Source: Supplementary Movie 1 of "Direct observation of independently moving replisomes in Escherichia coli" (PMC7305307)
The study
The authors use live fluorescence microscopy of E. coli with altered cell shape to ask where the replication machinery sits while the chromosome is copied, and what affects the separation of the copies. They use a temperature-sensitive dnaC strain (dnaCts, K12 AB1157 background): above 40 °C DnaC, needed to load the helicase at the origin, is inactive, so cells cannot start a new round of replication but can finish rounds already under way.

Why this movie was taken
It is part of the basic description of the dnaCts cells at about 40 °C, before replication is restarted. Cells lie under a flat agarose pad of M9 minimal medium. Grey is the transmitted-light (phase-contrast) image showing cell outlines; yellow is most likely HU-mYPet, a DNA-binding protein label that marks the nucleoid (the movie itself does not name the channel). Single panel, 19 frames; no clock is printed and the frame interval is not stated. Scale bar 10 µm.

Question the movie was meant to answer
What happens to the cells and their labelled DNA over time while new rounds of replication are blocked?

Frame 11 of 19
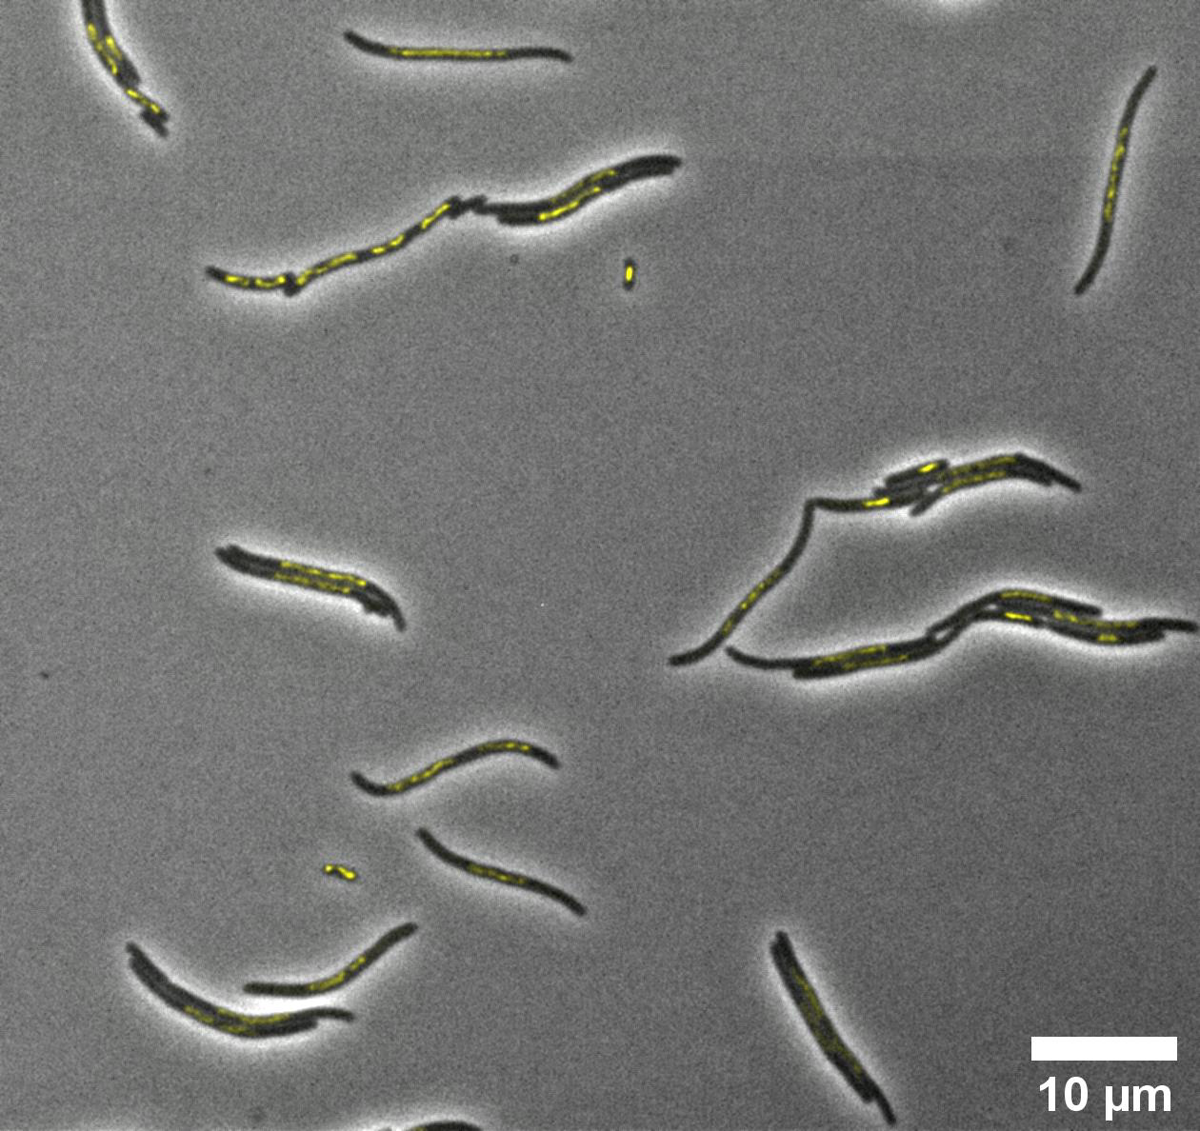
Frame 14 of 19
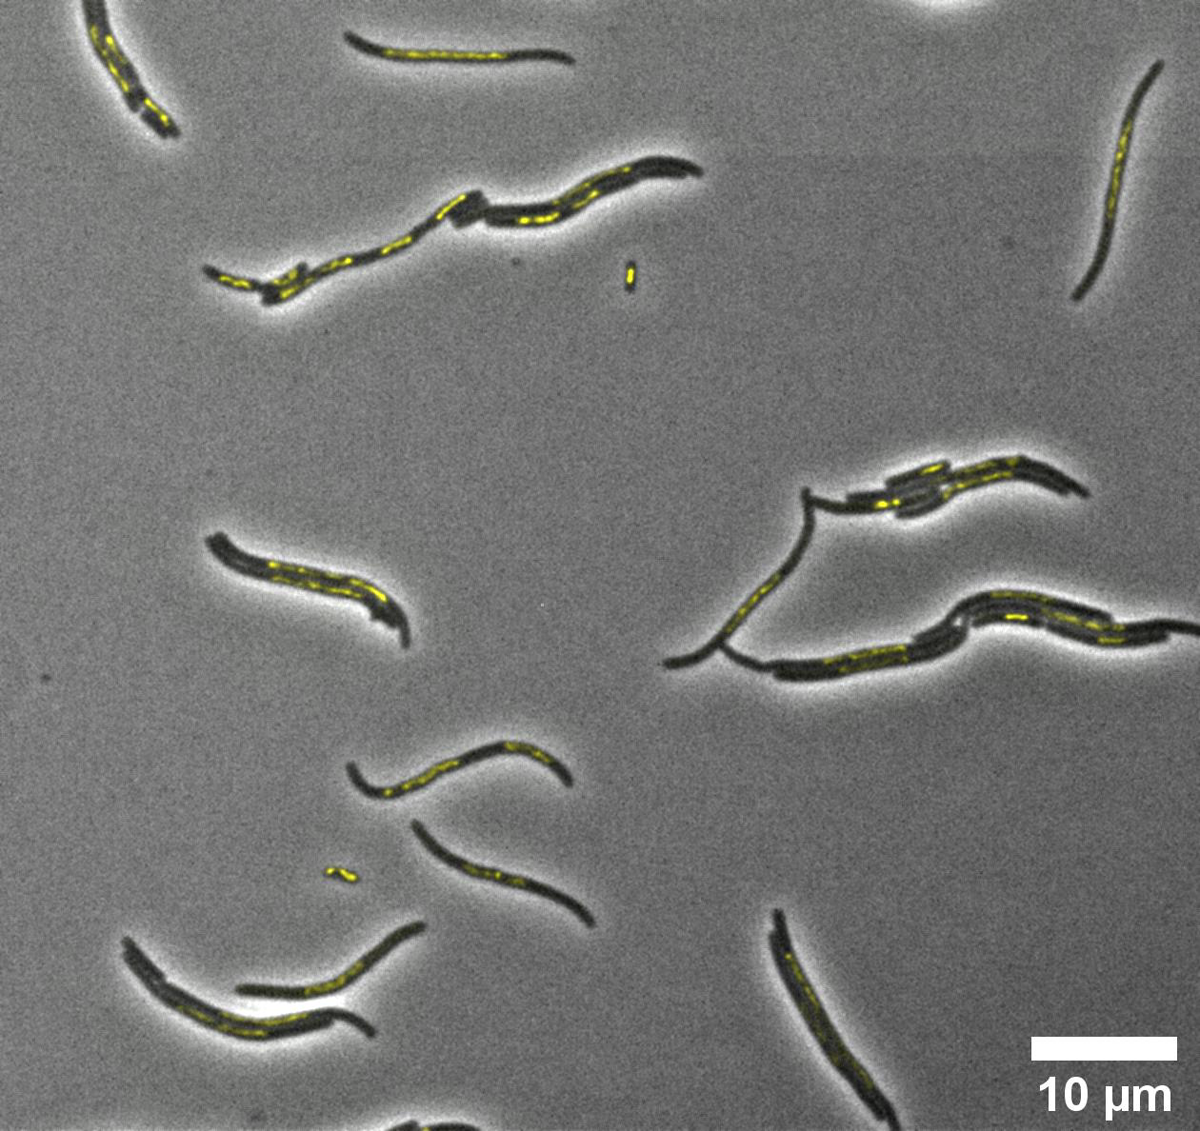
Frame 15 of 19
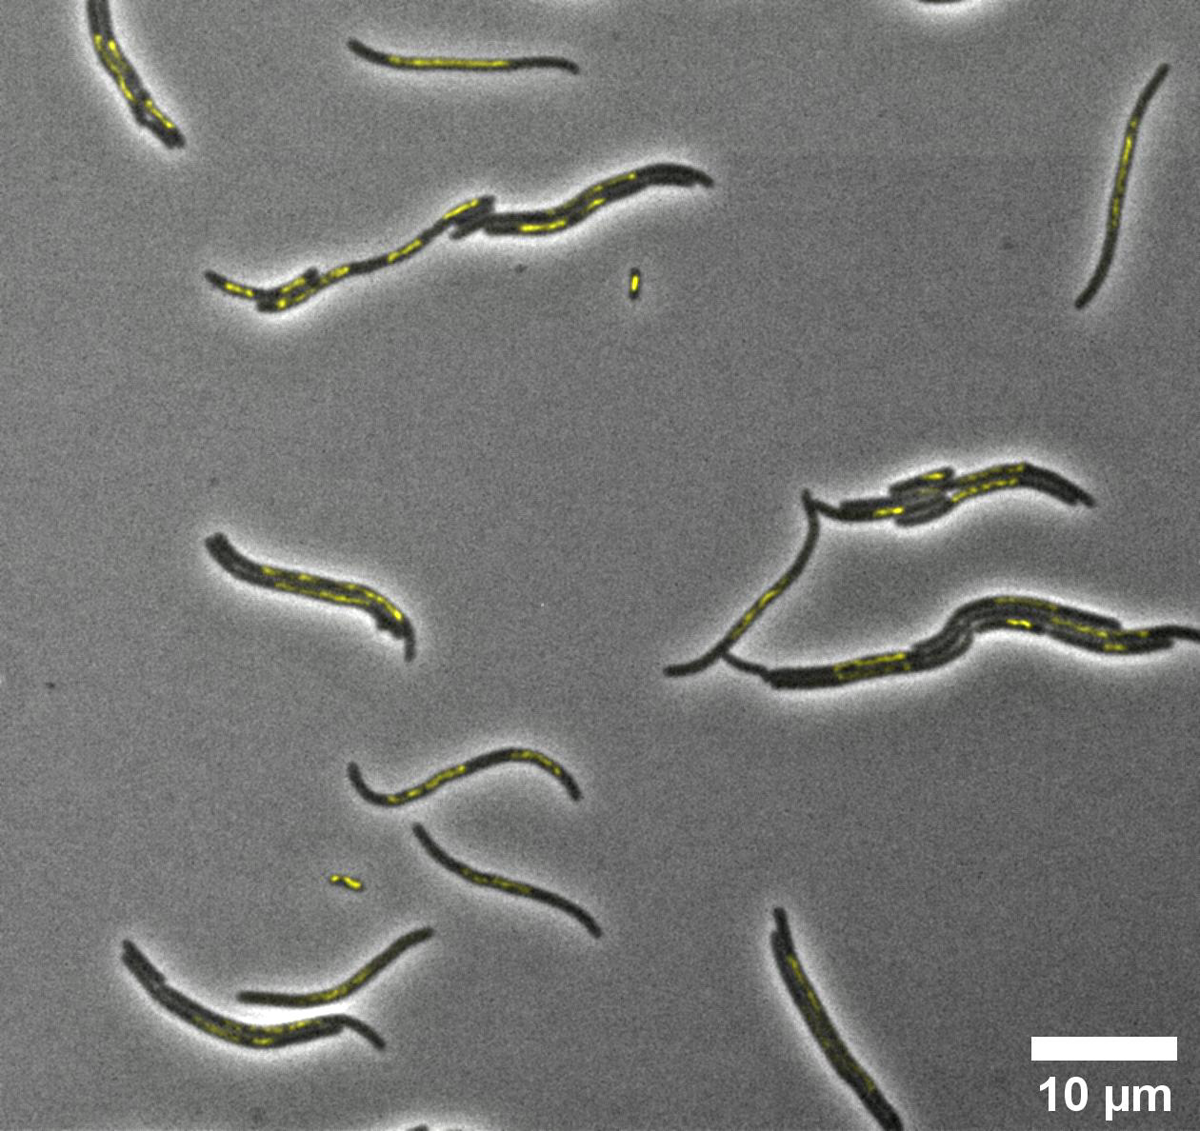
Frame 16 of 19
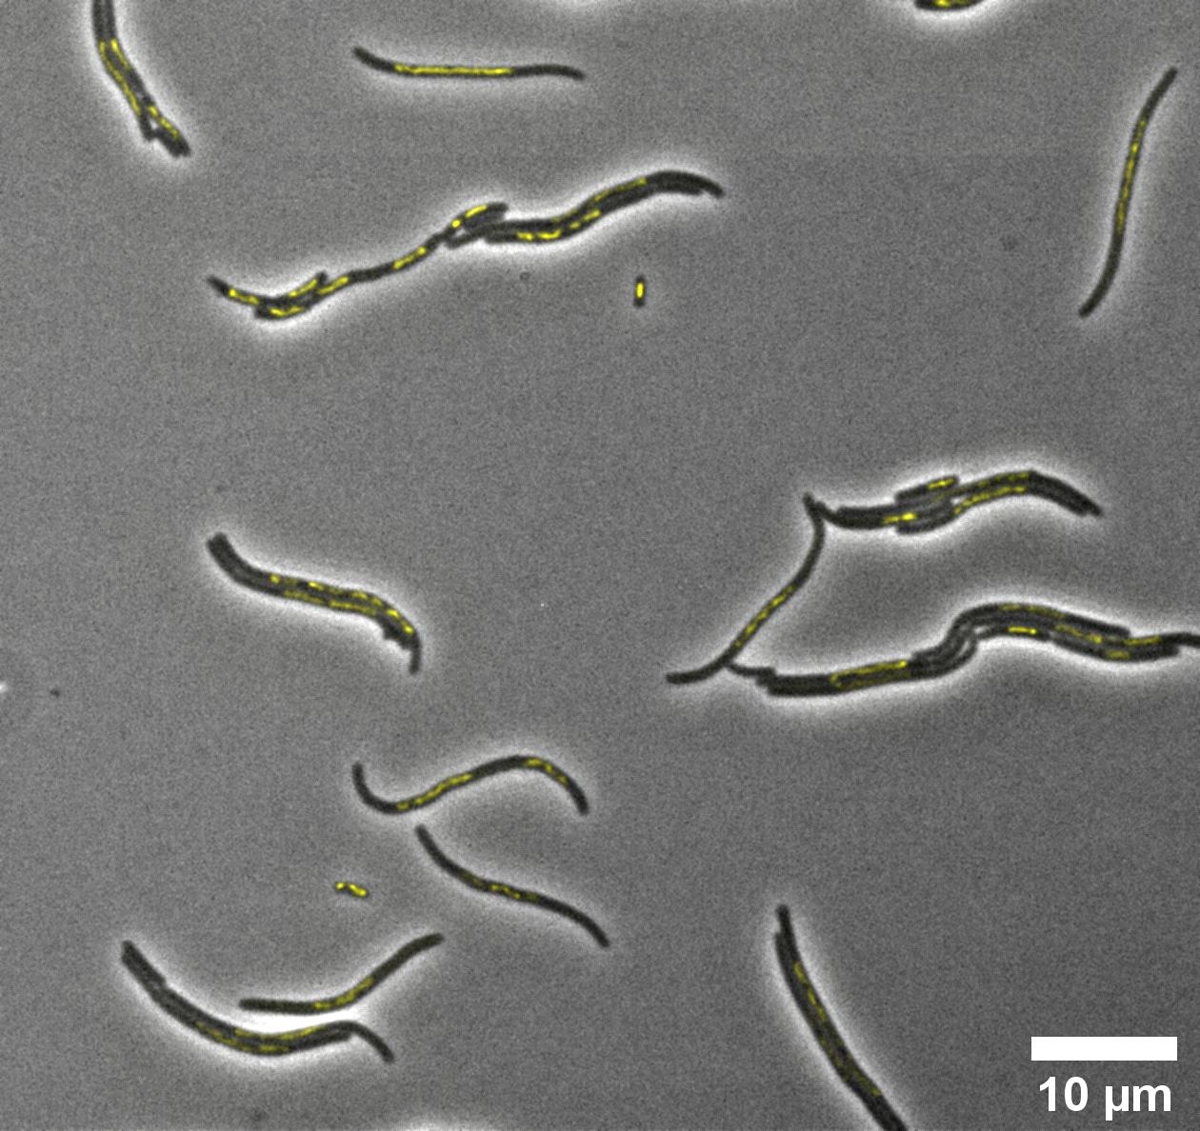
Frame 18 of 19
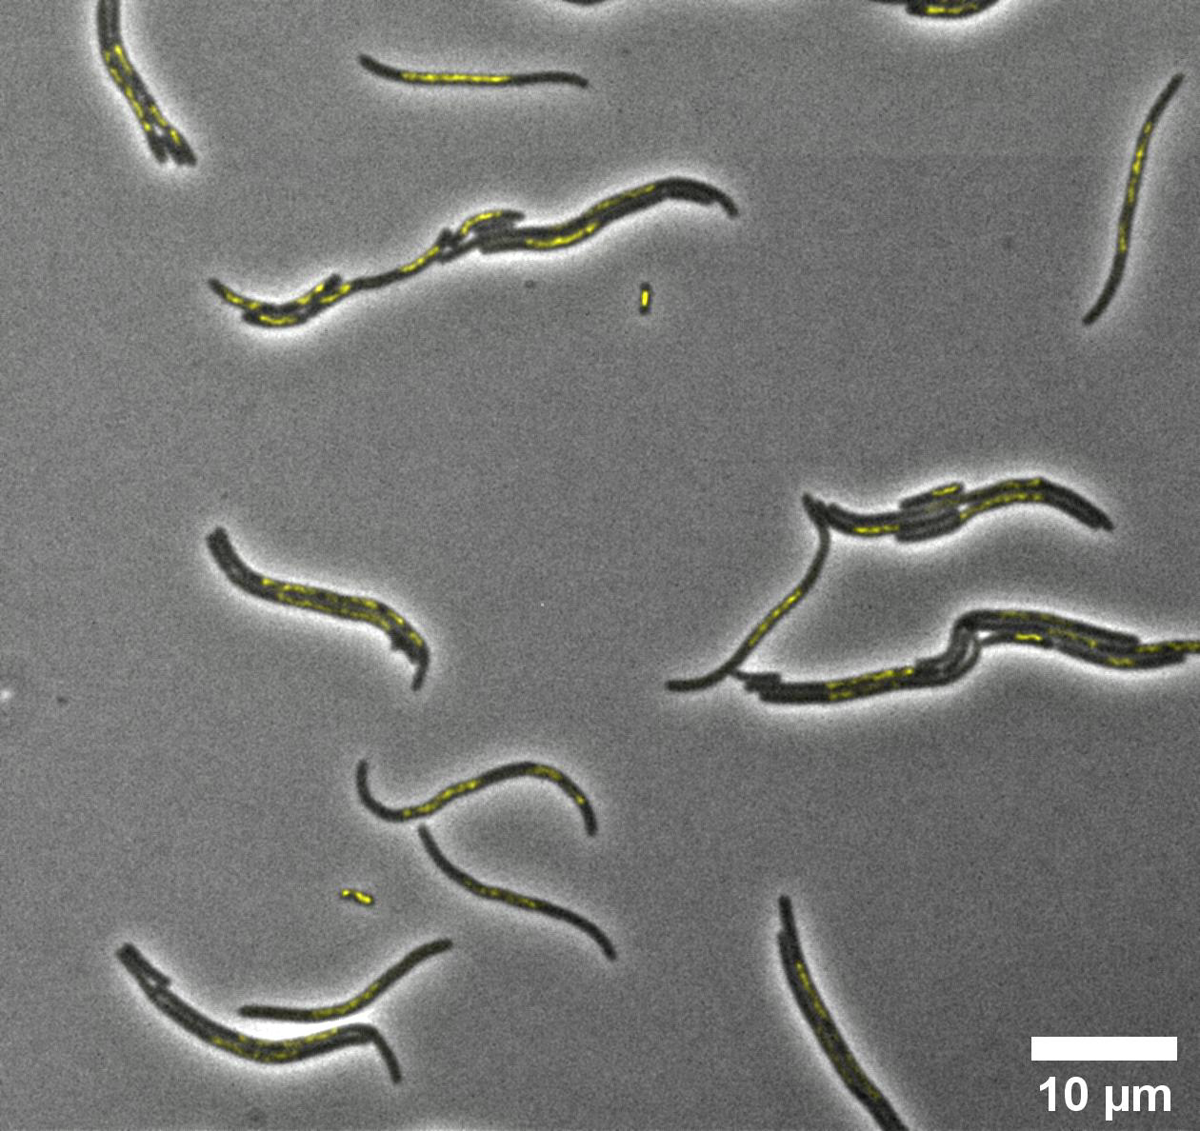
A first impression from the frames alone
Growth stops while the HU-mYPet signal keeps rising. Seen: this rod lengthens like the other single-nucleoid rods until about frame 9, then stays near the same length. Its central nucleoid remains long, continuous and bright, and earlier notes recorded its signal roughly doubling. If growth were limited only by genome copies, more nucleoid signal should not accompany growth arrest. Inference: the cell may have finished or escaped replication without separating the copies, while another stress such as SOS or an envelope defect stops elongation. Alternatively, a non-growing cell may stop diluting HU-mYPet, so that more label binds the same DNA.

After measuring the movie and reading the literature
One cell stops growing but its DNA-label rises
Among bacteria kept from starting new DNA copying, one cell of five followed to the end abruptly stops lengthening while the label on its single DNA mass keeps rising, and the movie cannot say whether that means more DNA or just more label protein.

With new rounds of replication blocked, dnaCts cells should lengthen around one central nucleoid. Of five isolated rods measured to the last frame, one stops. It grows 0.65 um per frame to frame 9 and 0.03 afterwards, staying near 16.4 um. Both poles halt together after drift correction, with no loss of focus or phase density. Another rod slows by about 60%; three keep growing without arrest.

The label does keep rising. Visible HU-mYPet is flat in frames 2-6, rises from frame 7, and levels off from frame 16 at 1.92 times its early value, 1.51 times that around arrest. Tiny non-growing objects dim slightly, so exposure did not increase. The size of the rise is less secure. If the overlay hides a background of 10-40 levels throughout the cell, the overall ratio is 1.75-1.54 and the growing control that looked flat would also rise; an increase after arrest remains in every case.

What cannot be tested comes first in interpretation: there is no DNA dye, locus tag, replisome marker or stress reporter. Extra DNA is narrowly favoured because the rise starts before arrest, keeps its rate through it and then levels off, and because a neighbour that visibly makes two nucleoids rises twofold. Against it, this nucleoid gets neither longer nor wider after frame 9, two other rods rise only about 1.3-fold, and the paper's still images show no replisome foci after 3 h at 40 C. Continued HU-mYPet synthesis without dilution is nearly as likely; faint HU outside nucleoids in those stills fits a hidden pool. The smoother nucleoid texture at arrest is unexplained.

The cause of arrest is unknown. Genome dilution is unlikely: its published effect is gradual, and a dimmer rod grows past 18 um. dnaC2 cells induce SOS, but nothing here reports it, and recA loss changed growth of one-genome cells little elsewhere.

The paper uses this movie for elongation alone. Fig. 2 and Supplementary Figs 1-2 do not show arrest or total label over time. The nearest paper opened, PMC11666246, covers leaky dnaC2 and gradual slowing; what remains new is one abrupt stop with rising label. It is a sound measurement of one cell without a mechanism; raw stacks of many cells with a locus or replisome marker would decide it.

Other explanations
1. More HU-mYPet on unchanged DNA (about 40%): synthesis continues without dilution. For: brightness rises at nearly constant nucleoid area; right rod gains label as it slows; faint HU signal outside the nucleoid in Supp. Fig. 1 shows a pool below the movie's display range may exist; floor test weakens the 'total was flat' objection. Against: rise starts about 2 frames before arrest and does not change rate at arrest; it levels off with no change in growth.
2. Compaction, focus or display processing (about 10%): for, texture goes from spotty to smooth at arrest (axial CV 0.31 to 0.18) and extent shrinks somewhat; authors deconvolve stacks. Against: steady phase sharpness, rise at all thresholds, and a post-arrest rise at every floor tried.
3. Global illumination or gain (<2%): tiny objects decline.
4. Growth out of focal plane (<3%): both poles sharp and stop together.
5. Genome shortage as cause of arrest (<5%): published effect is gradual; dimmer S_low2 grows past 18 um.
6. SOS/blocked forks as cause of arrest: possible, untested. dnaC2 induces SOS, but recA deletion barely changed growth of 1N cells.

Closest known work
Nearest, opened by keyword: PMC11666246, HU-mCherry in 1N and dnaC2 cells on agarose. Same: single-nucleoid filaments, slowed growth, leaky dnaC2. Differs: gradual slowing by genome dilution, more nucleoids grow faster. Left as new: one abrupt stop at both poles while label rises.
PMC2500167, opened by keyword: dnaC2 induces SOS, about 18% fail to finish replication; bulk assays.
PMC3308344, opened by keyword: fork arrest/reactivation in dnaC2 by flow cytometry; discusses inducible stable DNA replication.
PMC7305307, source, opened: failed segregation after restart (Supp. Fig. 13 caption).
PMC8155583 and PMC2586660, abstracts only: replication runs on in starved or stringent cells.
PMC13639054, abstract only: gene expression continues in cells whose growth stops on carbon loss.

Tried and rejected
Rejected: global gain, stage drift and out-of-plane growth, threshold artefact. Tried and unfavourable: transverse doubling of the nucleoid not found; floor test makes the 1.9x ratio and the flat control unreliable; intermediate ratios in right and arc rods. Not specific: nucleoid texture correlation rises 0.43 to 0.70, but a growing rod had 0.78. Searches for abrupt single-cell arrest with rising DNA or HU label gave no match.

